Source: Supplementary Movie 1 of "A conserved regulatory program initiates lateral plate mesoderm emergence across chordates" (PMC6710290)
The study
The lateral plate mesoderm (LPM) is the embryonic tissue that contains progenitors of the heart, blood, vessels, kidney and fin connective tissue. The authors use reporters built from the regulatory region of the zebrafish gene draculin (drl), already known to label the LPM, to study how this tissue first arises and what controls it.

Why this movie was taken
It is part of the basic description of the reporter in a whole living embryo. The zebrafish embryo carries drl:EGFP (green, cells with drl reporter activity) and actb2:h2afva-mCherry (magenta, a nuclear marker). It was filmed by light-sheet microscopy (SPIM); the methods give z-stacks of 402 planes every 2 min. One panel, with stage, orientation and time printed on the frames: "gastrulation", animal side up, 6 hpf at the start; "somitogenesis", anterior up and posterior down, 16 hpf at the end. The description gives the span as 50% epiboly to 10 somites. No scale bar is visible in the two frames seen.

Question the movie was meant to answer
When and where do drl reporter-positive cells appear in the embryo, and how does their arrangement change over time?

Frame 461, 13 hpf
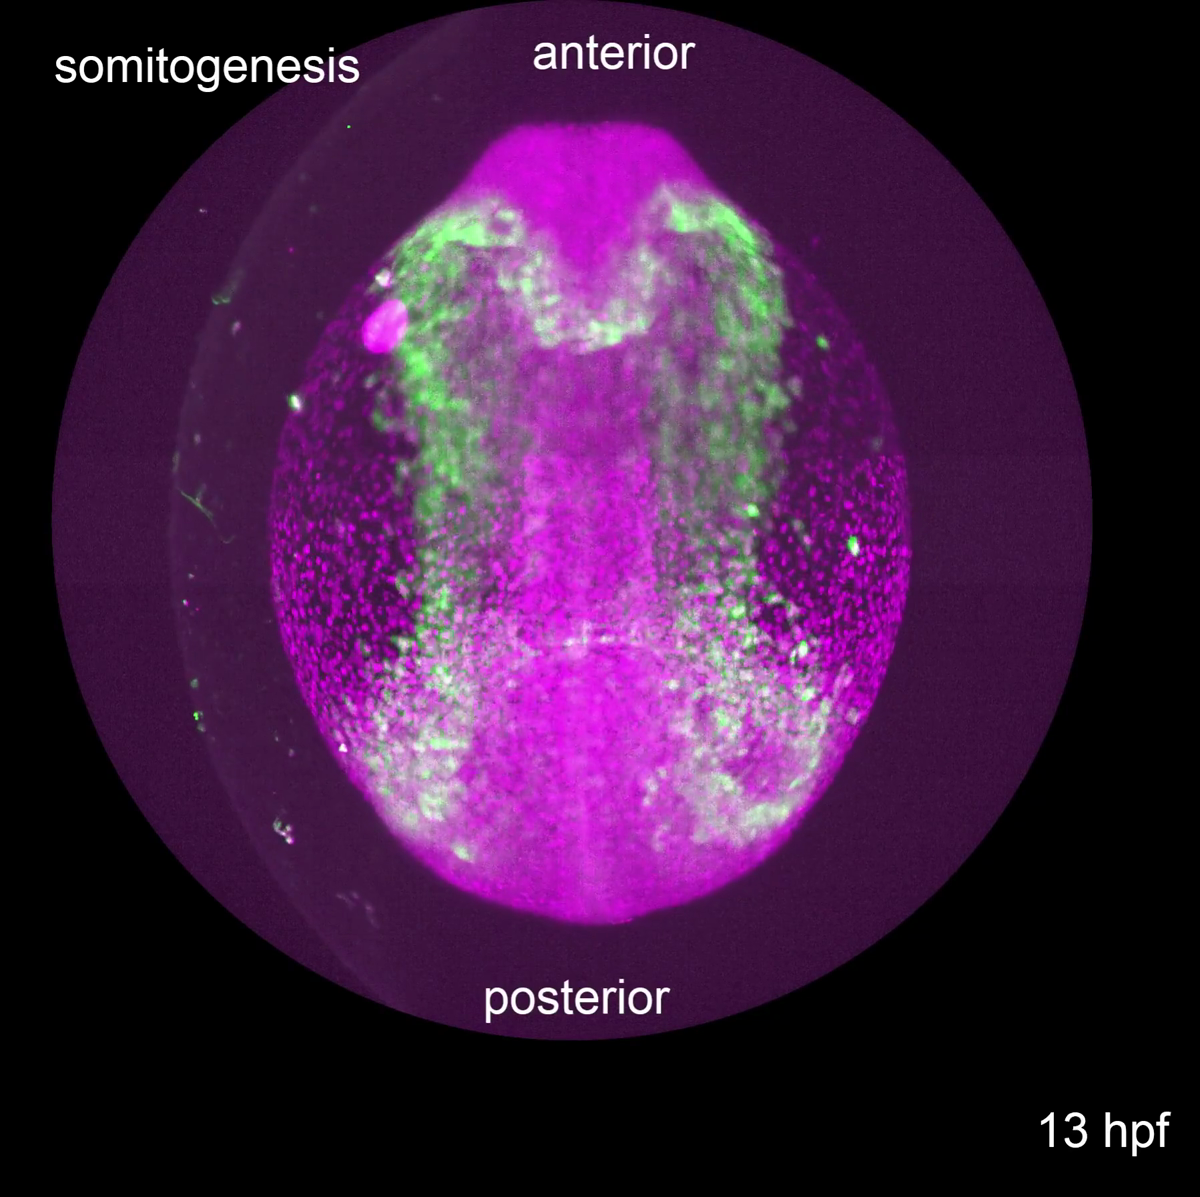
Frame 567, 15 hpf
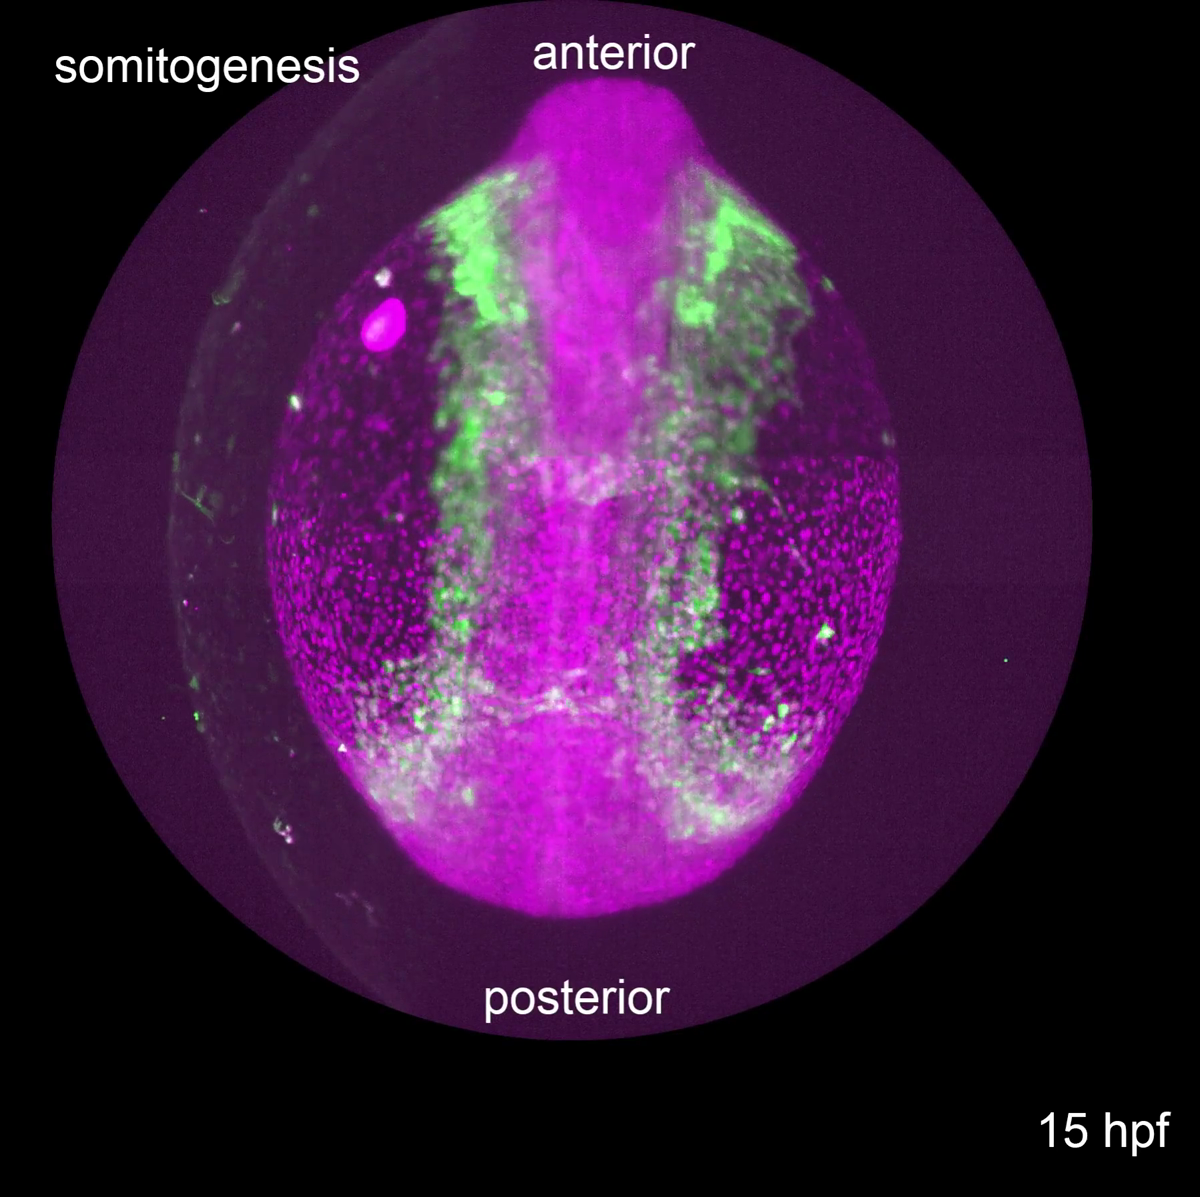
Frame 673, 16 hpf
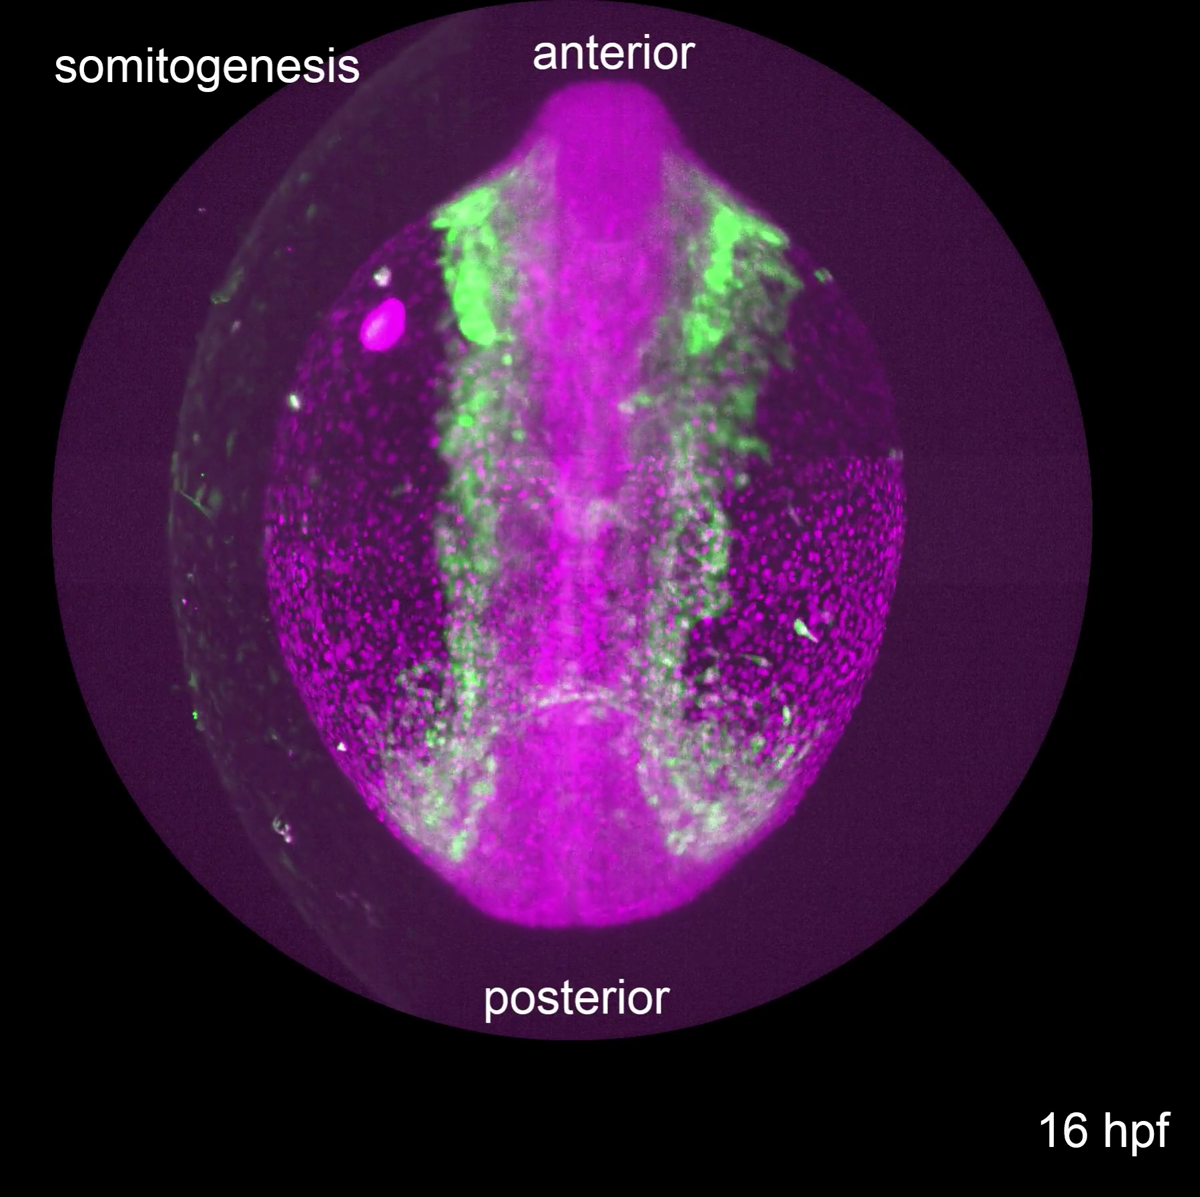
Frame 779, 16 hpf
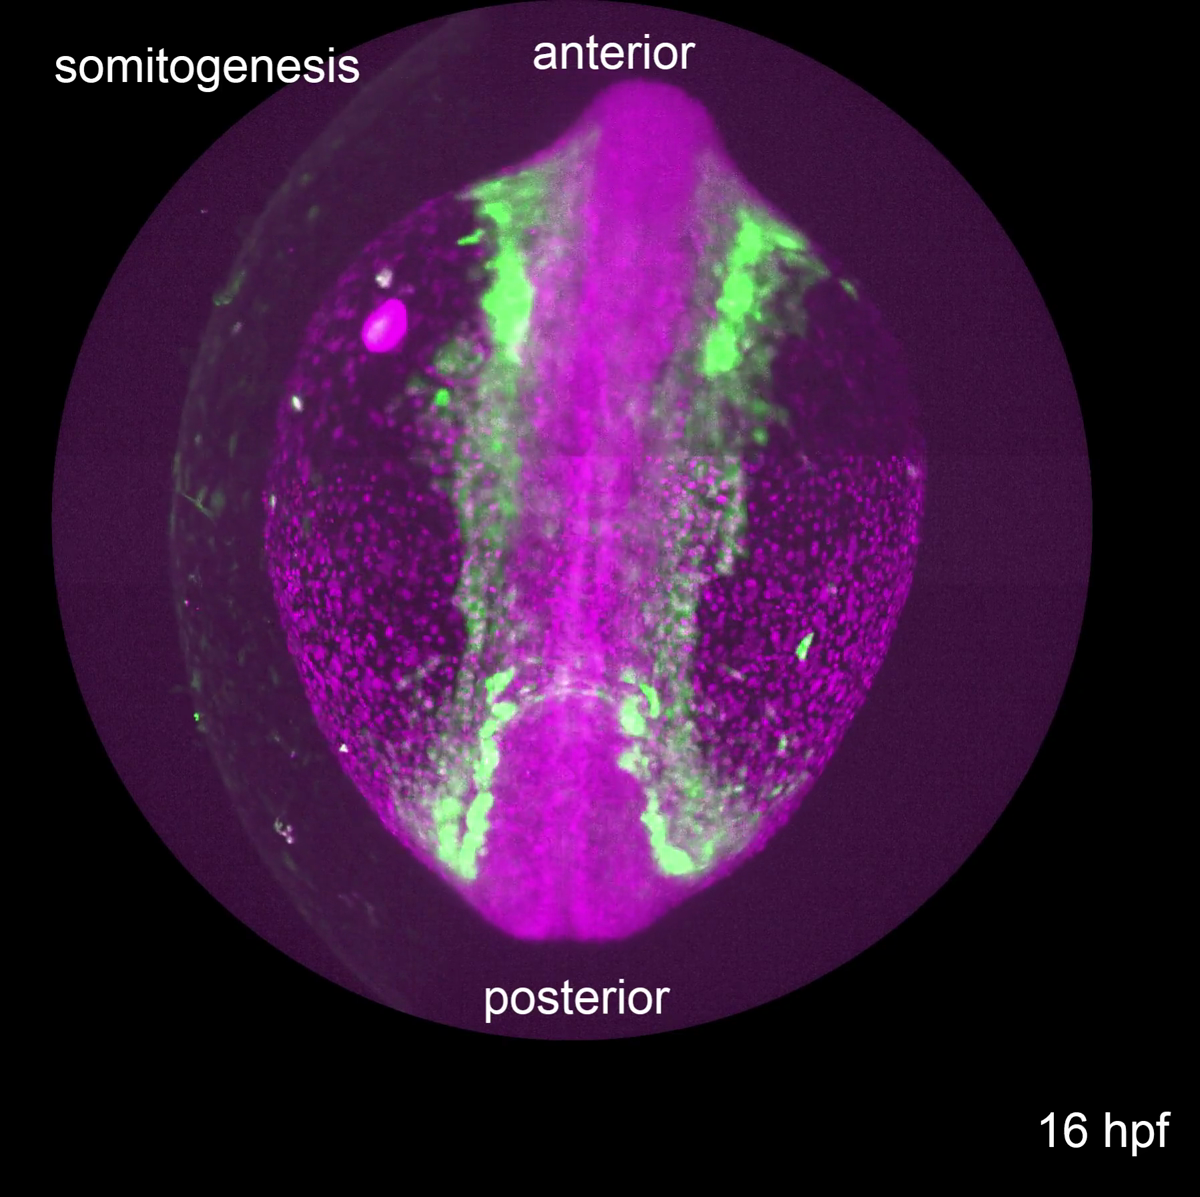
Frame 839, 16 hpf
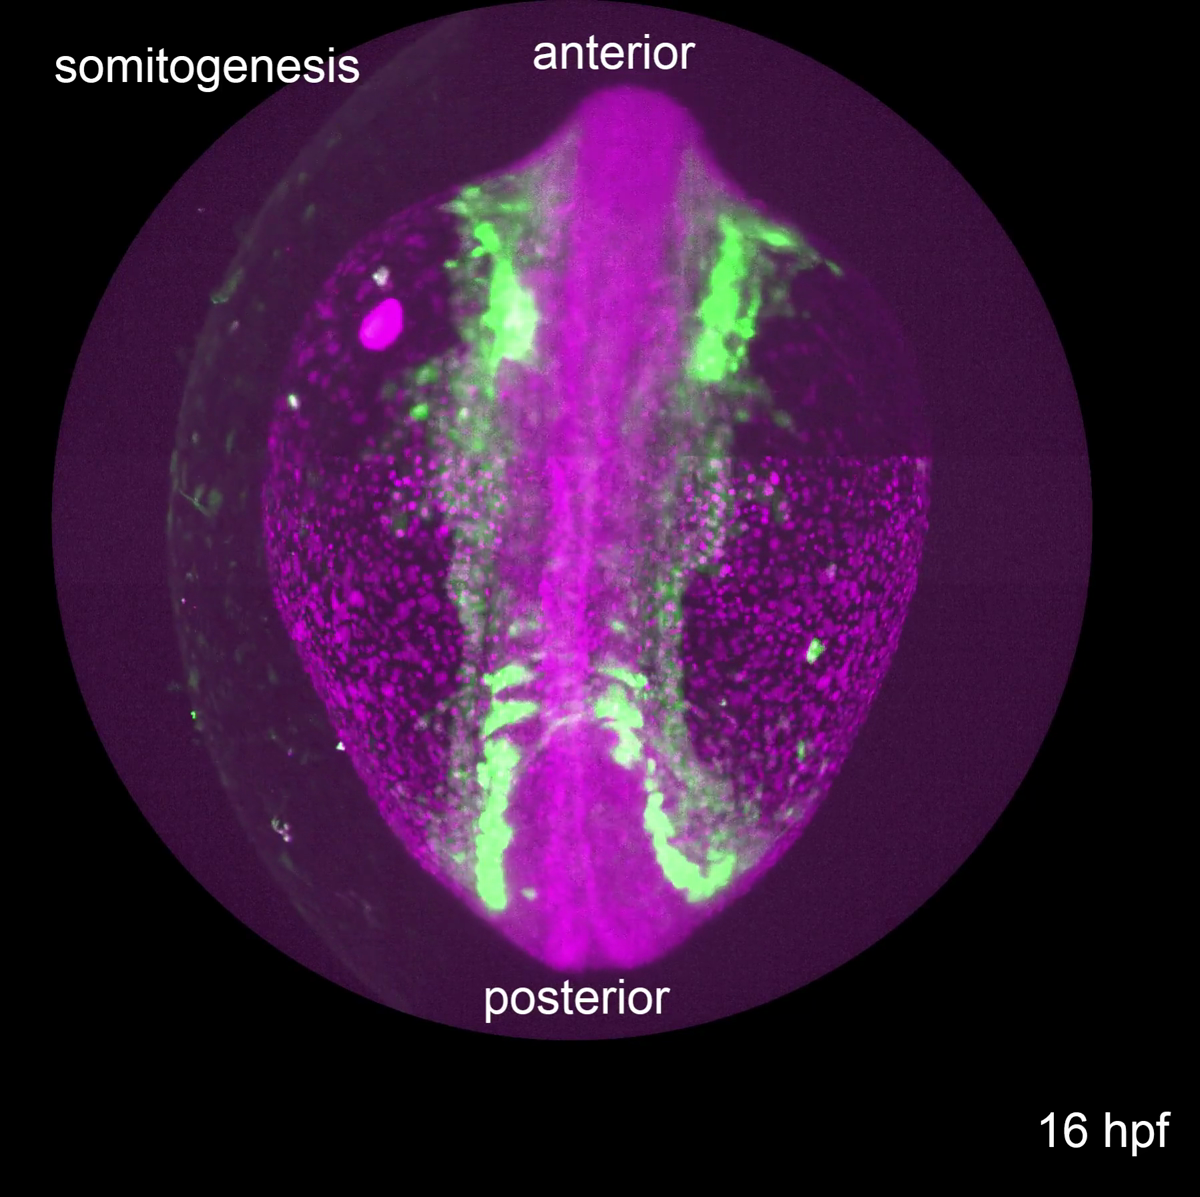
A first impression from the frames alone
The posterior cords are beaded before they form paired inward wedges. Seen: the cords first brighten in separated patches (719-767), then their anterior parts become roughly paired transverse wedges pointing to the midline (779-839), with fainter pairs ahead. Established: angioblasts move to the midline as somites mature. Inference: beading before obvious inward movement could mean that periodicity is set within the stripe, by clustered cells or segment-timed reporter activity, and not only by where the somites let cells through. The beads may instead be chance groups of early bright cells; I cannot show that each bead becomes a wedge.

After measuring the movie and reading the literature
Patchy blood-vessel stripes before paired inward wedges
In a zebrafish embryo the stripes that contain future blood and vessel cells light up as unevenly spaced patches before their front ends push inward as paired wedges, and these movies cannot tell whether the patches already set where the wedges form.

The missing tests come first. Somite boundaries cannot be seen in the nuclear channel, saturation prevents cell tracking, and no segmentation mutant is shown. My profile test of whether early patches predict wedges found nothing in Movie 2, but it also found nothing in Movie 1, where continuity can be seen (0 of 12). It cannot be used against the idea, and the interpretation is left as undecided.

The observed sequence is real. The medial stripes of the posterior lateral plate, where drl overlaps blood and vessel markers, show separate bright patches from about frame 681. At frame 739 the patches are unevenly spaced, 27 to 50 px apart on the left and 16 to 36 on the right. Most inward movement follows: the gap between the second left and right tips falls from 130 px at frame 715 to 116 at 755 and 66 at 827. Of four clear wedges, three can be followed by eye to one earlier patch, while one is composite. More posterior patches merge into a cord. Since cells were not tracked, this is continuity of signal only.

Evidence on a pre-existing pattern is mixed. For it, left and right patches correlate before movement in Movie 1 (p = 0.002 to 0.04), but this is one embryo, the frames are not independent, and the correlation is lost by 763-779. In Movie 2 several patches lie close to later bulge tips. Against it, spacing is uneven, Movie 2 brightness is not paired between sides (p = 0.27 to 0.78), and one bright segment with two main patches later bears three tips. The bulges look paired at frame 300, yet this too is not significant.

The account I favour is uneven onset of strong reporter activity followed by movement through somite-set passages. The cause is inferred, not seen. Angioblasts are already stated to migrate between somites, with somite morphogenesis required and a front-to-back order. What remains new is only the description of uneven drl patches before wedges in Movie 1, with a similar sequence in Movie 2. Movies 3 and 4 cannot test it.

The source paper displays the event in its movies but does not discuss it in the passages read. Fig. 1i shows spotted lmo2 signal in the same stripe, Fig. 2 stops at 5 somites, and Fig. 3 shows the stripe only in lateral view. A somite marker with tracked nuclei would separate a stripe-intrinsic pattern from one imprinted by somites.

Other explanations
(1) Rhythm set inside the stripe (timed reporter activity or clustering): about 0.15. For: 3 of 4 wedges follow one patch and left-right patch correlation in Movie 1; near matches in Movie 2. Against: uneven spacing; brightness not paired between sides in Movie 2 (p = 0.27-0.78). The correlation comes from one embryo, its frames are not independent, and shared ends of the cords may raise it.

(2) Somites imprint the patches by contact or squeezing before visible movement: about 0.18. The same evidence fits, and it cannot be separated from (1) without a somite marker.

(3) Display, fusion or projection artefact as the full explanation: about 0.02. For: saturation and a dark band in Movie 2 near x = 540-555. Against: in Movie 1 patches move with the tissue past a static arc and are visible before most saturation.

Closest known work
Nearest: PMC4468421 (opened): angioblasts specified in the lateral plate migrate between the somites to the midline, fli1a:EGFP imaged 12.5-16 hpf. Same: segmental inward movement. Left as new: the drl reporter shows uneven patches before wedges; no such sequence in the passages read.

PMC8863375 (opened, passages; abstract): midline angioblast migration requires somite morphogenesis and progresses front to back, through a midline cavity. No patch analysis in the passages read.

PMC3045372 (opened): etsrp-positive trunk stripes evenly distributed on either side of the midline, an asymmetric break at 8 somites, an inner population from 12-14 somites, and proliferation in the stripe. Fixed stages; no segment-spaced clusters in the passages read.

PMC8044719 (abstract only): LPM cells move along the ventral somite surface.

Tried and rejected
Patch-to-wedge profile prediction in Movie 2: uniform-shift test r = 0.05-0.22, p = 0.58-0.91 (6 of 6 null); larger shifts gave r up to 0.41 on one side and 0.52 against the opposite side, no null computed. Allowing shift and stretch: 16 of 16 null in Movie 2 (p = 0.125-0.99), but also 12 of 12 null in Movie 1 (p = 0.13-0.865), where continuity is visible. The test is therefore blind and I withdraw my earlier claim that patches do not predict wedges.

Autocorrelation in Movie 2: late bulges weak near 22-27 px (mostly r 0.1-0.3), early brightness mixed; no strong periodicity. Phase-correlation drift correction not used. Left tip positions at 771 (559) and 803 (548) are contaminated by the arc and were ignored. Somite boundaries in the nuclear channel: not visible.

